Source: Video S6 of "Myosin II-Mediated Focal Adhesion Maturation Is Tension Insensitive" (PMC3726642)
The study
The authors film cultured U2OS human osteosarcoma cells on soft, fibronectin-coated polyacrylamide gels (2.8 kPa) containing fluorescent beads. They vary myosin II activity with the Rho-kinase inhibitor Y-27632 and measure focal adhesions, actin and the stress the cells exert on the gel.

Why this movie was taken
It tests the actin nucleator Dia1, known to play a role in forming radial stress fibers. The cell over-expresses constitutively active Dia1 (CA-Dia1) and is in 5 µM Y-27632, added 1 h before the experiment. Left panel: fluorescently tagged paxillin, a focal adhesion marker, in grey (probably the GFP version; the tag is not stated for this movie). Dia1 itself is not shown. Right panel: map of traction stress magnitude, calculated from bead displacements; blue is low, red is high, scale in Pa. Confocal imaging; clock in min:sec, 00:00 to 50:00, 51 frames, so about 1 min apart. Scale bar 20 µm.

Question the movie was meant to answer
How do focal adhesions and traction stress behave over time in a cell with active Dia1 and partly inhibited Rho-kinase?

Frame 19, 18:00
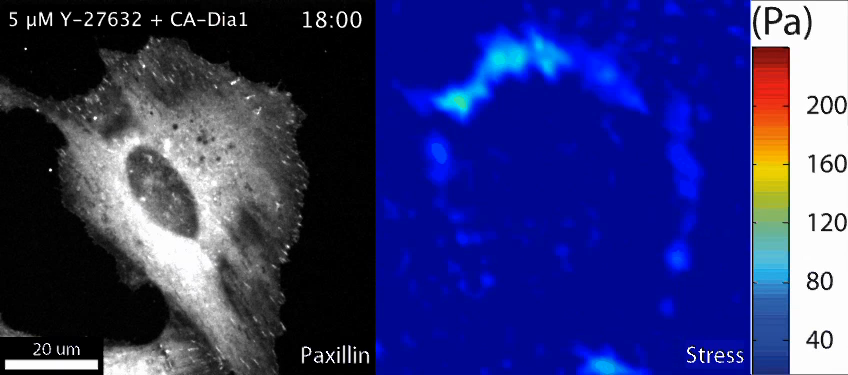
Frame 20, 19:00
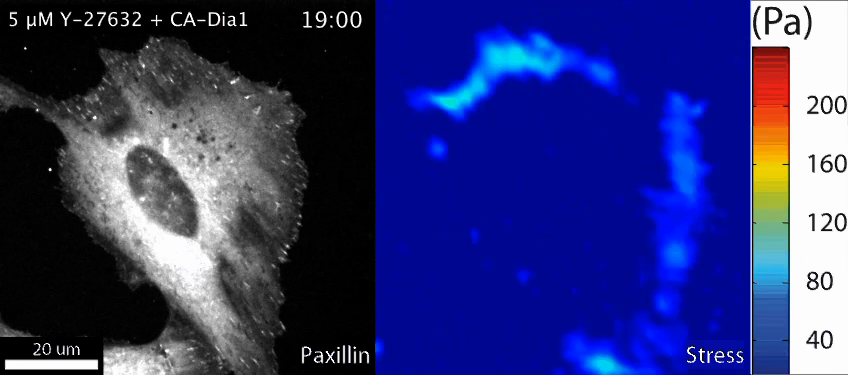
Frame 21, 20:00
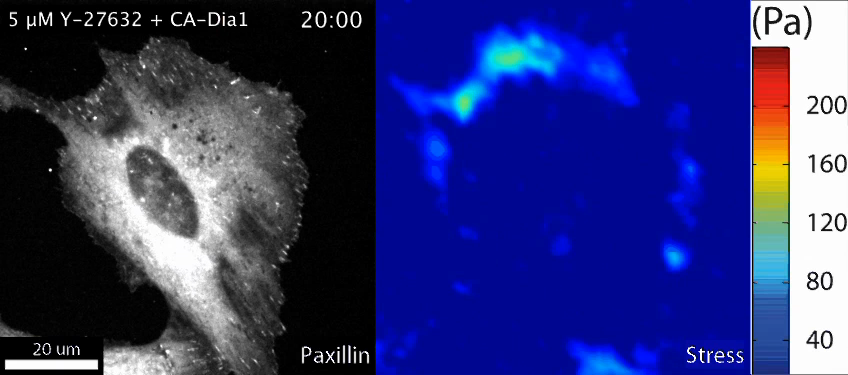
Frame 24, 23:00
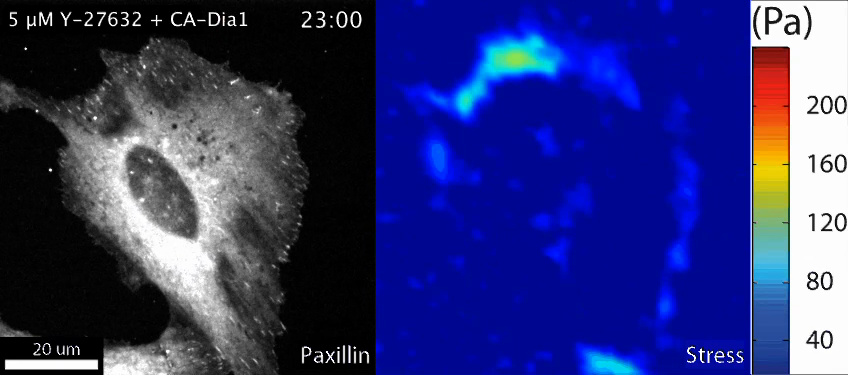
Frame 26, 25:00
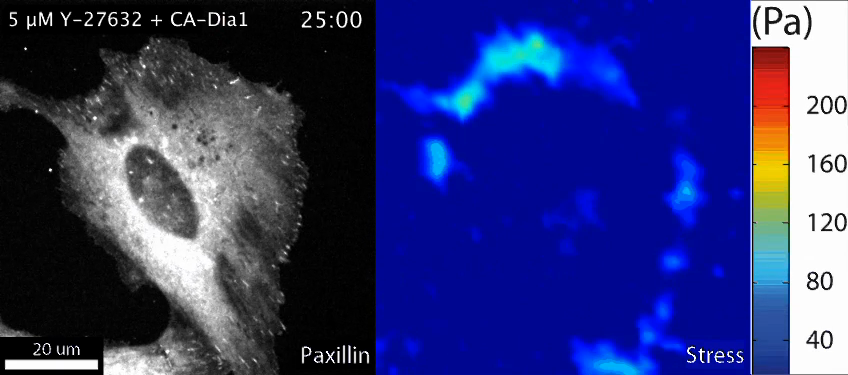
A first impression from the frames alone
Local paxillin clustering is followed by a lasting rise in traction at a single site. Seen: separate short adhesions merge into a brighter paxillin cluster at about 16:00-20:00. Stress beside it rises from roughly 70 Pa at the start to about 155-160 Pa at the end, and this is the only site with sustained growth in both signals. The hottest point appears to sit at the inward-curving junction between process and margin, although traction usually concentrates at protruding tips or convex corners. Inference: several actin bundles, possibly Dia1-built, may converge there, or the off-frame process may be pulling. Cause and order are unresolved.

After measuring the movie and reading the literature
Adhesion cluster sits where pull keeps rising
In the one filmed cell of this kind, a few neighbouring grip points thickened into a cluster and the pull on the soft gel under them rose about two and a half times over 50 minutes, but the order of the two events is unclear, and an untreated cell shows the same kind of joint rise.

What cannot be tested comes first: this is one CA-Dia1 cell and one event, with no actin channel, no stress vectors and a process that leaves the frame. Cause and mechanism are therefore open.

What is seen is solid in outline. At the inward-curving junction between a thin process and the broad margin, several short paxillin streaks thicken and the gap between them fills. Local paxillin roughly doubles around frame 18 and stays high, while dome and right-margin adhesions stay flat. The comparison is needed because the panel is contrast-rescaled as it bleaches; debris outside the cell brightens 2.6-4.1x. Fusion itself is unresolved. Traction under the cluster rises from 63 to 152 Pa, the largest gain of 41 discs along the margin (+90 Pa, next +52).

Two parts of the claim fail or stay open. "Followed by" is undecided: fitted steps fall at frames 18 (paxillin), 19 (dome traction) and 21 (local traction), with no lag peak. Traction also rose before clustering, but mainly over the first three frames. "Single site" is too strong: 34 of 41 discs gained, and stress outside the site rose 1.49x, although late map noise inflates that figure and one site fell to 0.74x. The final steep rise is shared with the dome.

In the other movies, both signals at least double in 1 of 5: a wild-type site going from 85 to 195 Pa as short adhesions become a thick one, paxillin 24 to 50. A wider box gave only 1.3x there, so that repeat is moderate evidence. A second wild-type site and one 2 µM site at least double in traction with little centred paxillin change. The alpha-actinin cell shows modest, mixed changes; drug alone at 5 or 10 µM shows only noisy sites. CA-Dia1 is thus not required for this kind of event, but one cell per condition gives no frequency.

I favour ordinary adhesion consolidation while traction rises broadly, about 60%. Pulling by the off-frame process or map artefact remain possible.

All four figures of the paper were opened. None shows this site; Fig 1b shows stress climbing after a wild-type adhesion stops lengthening. PMC4714978 links fusing bundles to stronger traction and larger adhesions. What is left as new is the instance and its level, 150-165 Pa against about 100 Pa for single CA-Dia1 adhesions, and a cluster is not one adhesion. Interest is low.

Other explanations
Off-frame process or neighbour pulling (about 17%). For: process and lower cell leave the field; mapped stress at the bottom border appears from near zero. Against: the process gains little (41 to 61 Pa) and adhesions are not aligned with it. Untestable without vectors.

CA-Dia1-specific bundle convergence (about 10%). For: Dia1 promotes radial fibres (paper's premise); S3 (drug alone) lacks the event. Against: S1 shows it without Dia1; S3 is one cell filmed for 25 min.

Map artefact: bead bleaching, gel drift against the after-cell reference, regularised smearing (about 11%). For: interior noise sd 0.8 to 8.6 Pa and spurious interior stress appears late, so part of the 'cell-wide' rise may be noise. Against: +90 Pa is ten times that noise, local and smooth.

Focus, thickness or display scaling for the whole effect (about 2%). For: rescaling is real. Against: two other adhesion groups stay flat; cannot explain the separate traction map.

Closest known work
Nearest: PMC3726642 (source, opened). Same cells, gel and method; stress rises during and after adhesion growth (Fig 1b). Left as new: only this instance, a multi-adhesion cluster at a concave junction in a CA-Dia1 cell.

PMC4714978 (opened at passages): U2OS actin arcs fuse into thicker bundles; end adhesions pull harder and enlarge. Differs: actin imaged, 26 kPa gel, no CA-Dia1 plus Y-27632.

PMC4352062 (opened by keyword, one irrelevant passage; abstract): ventral fibres of U2OS under higher tension. No concave-junction passage returned; not read in full.

Abstract only: PMC3585413 and PMC10482382 (corners, convex versus concave fronts) and PMC11217342 (local traction rise followed by adhesion sliding and disassembly, opposite outcome).

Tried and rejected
Drift: debris fixed within about 1 px. Retraction: edge moved <=3 px. Fixed bright spot at (94,117): about 20 px away, outside the cluster box. Rescaling: other groups flat. Lead-lag: raw r 0.7-0.86 at all lags is shared trend; detrended r reaches 0.39 at +8 frames, differenced none. Withdrawn: my earlier claim that traction was clearly rising before the cluster; it depends on the first 3 frames. Withdrawn: wild-type corner as a clear two-signal repeat; in the centred box its paxillin rises only 1.2x (25.7 to 30.7), and 2.2x only in a shifted, post-hoc box. A wider 36-px box gave S1 only 1.2x (corner) and 1.3x (top), so the S1 top repeat is box-dependent. S5 process base: traction 35 to 60 Pa, paxillin flat when centred (10.2 to 11.2), 14 to 34 in a shifted box. S5 notch: traction 78 to 98, paxillin 45.7 to 62.8. One matched-box run gave no output and was repeated smaller.

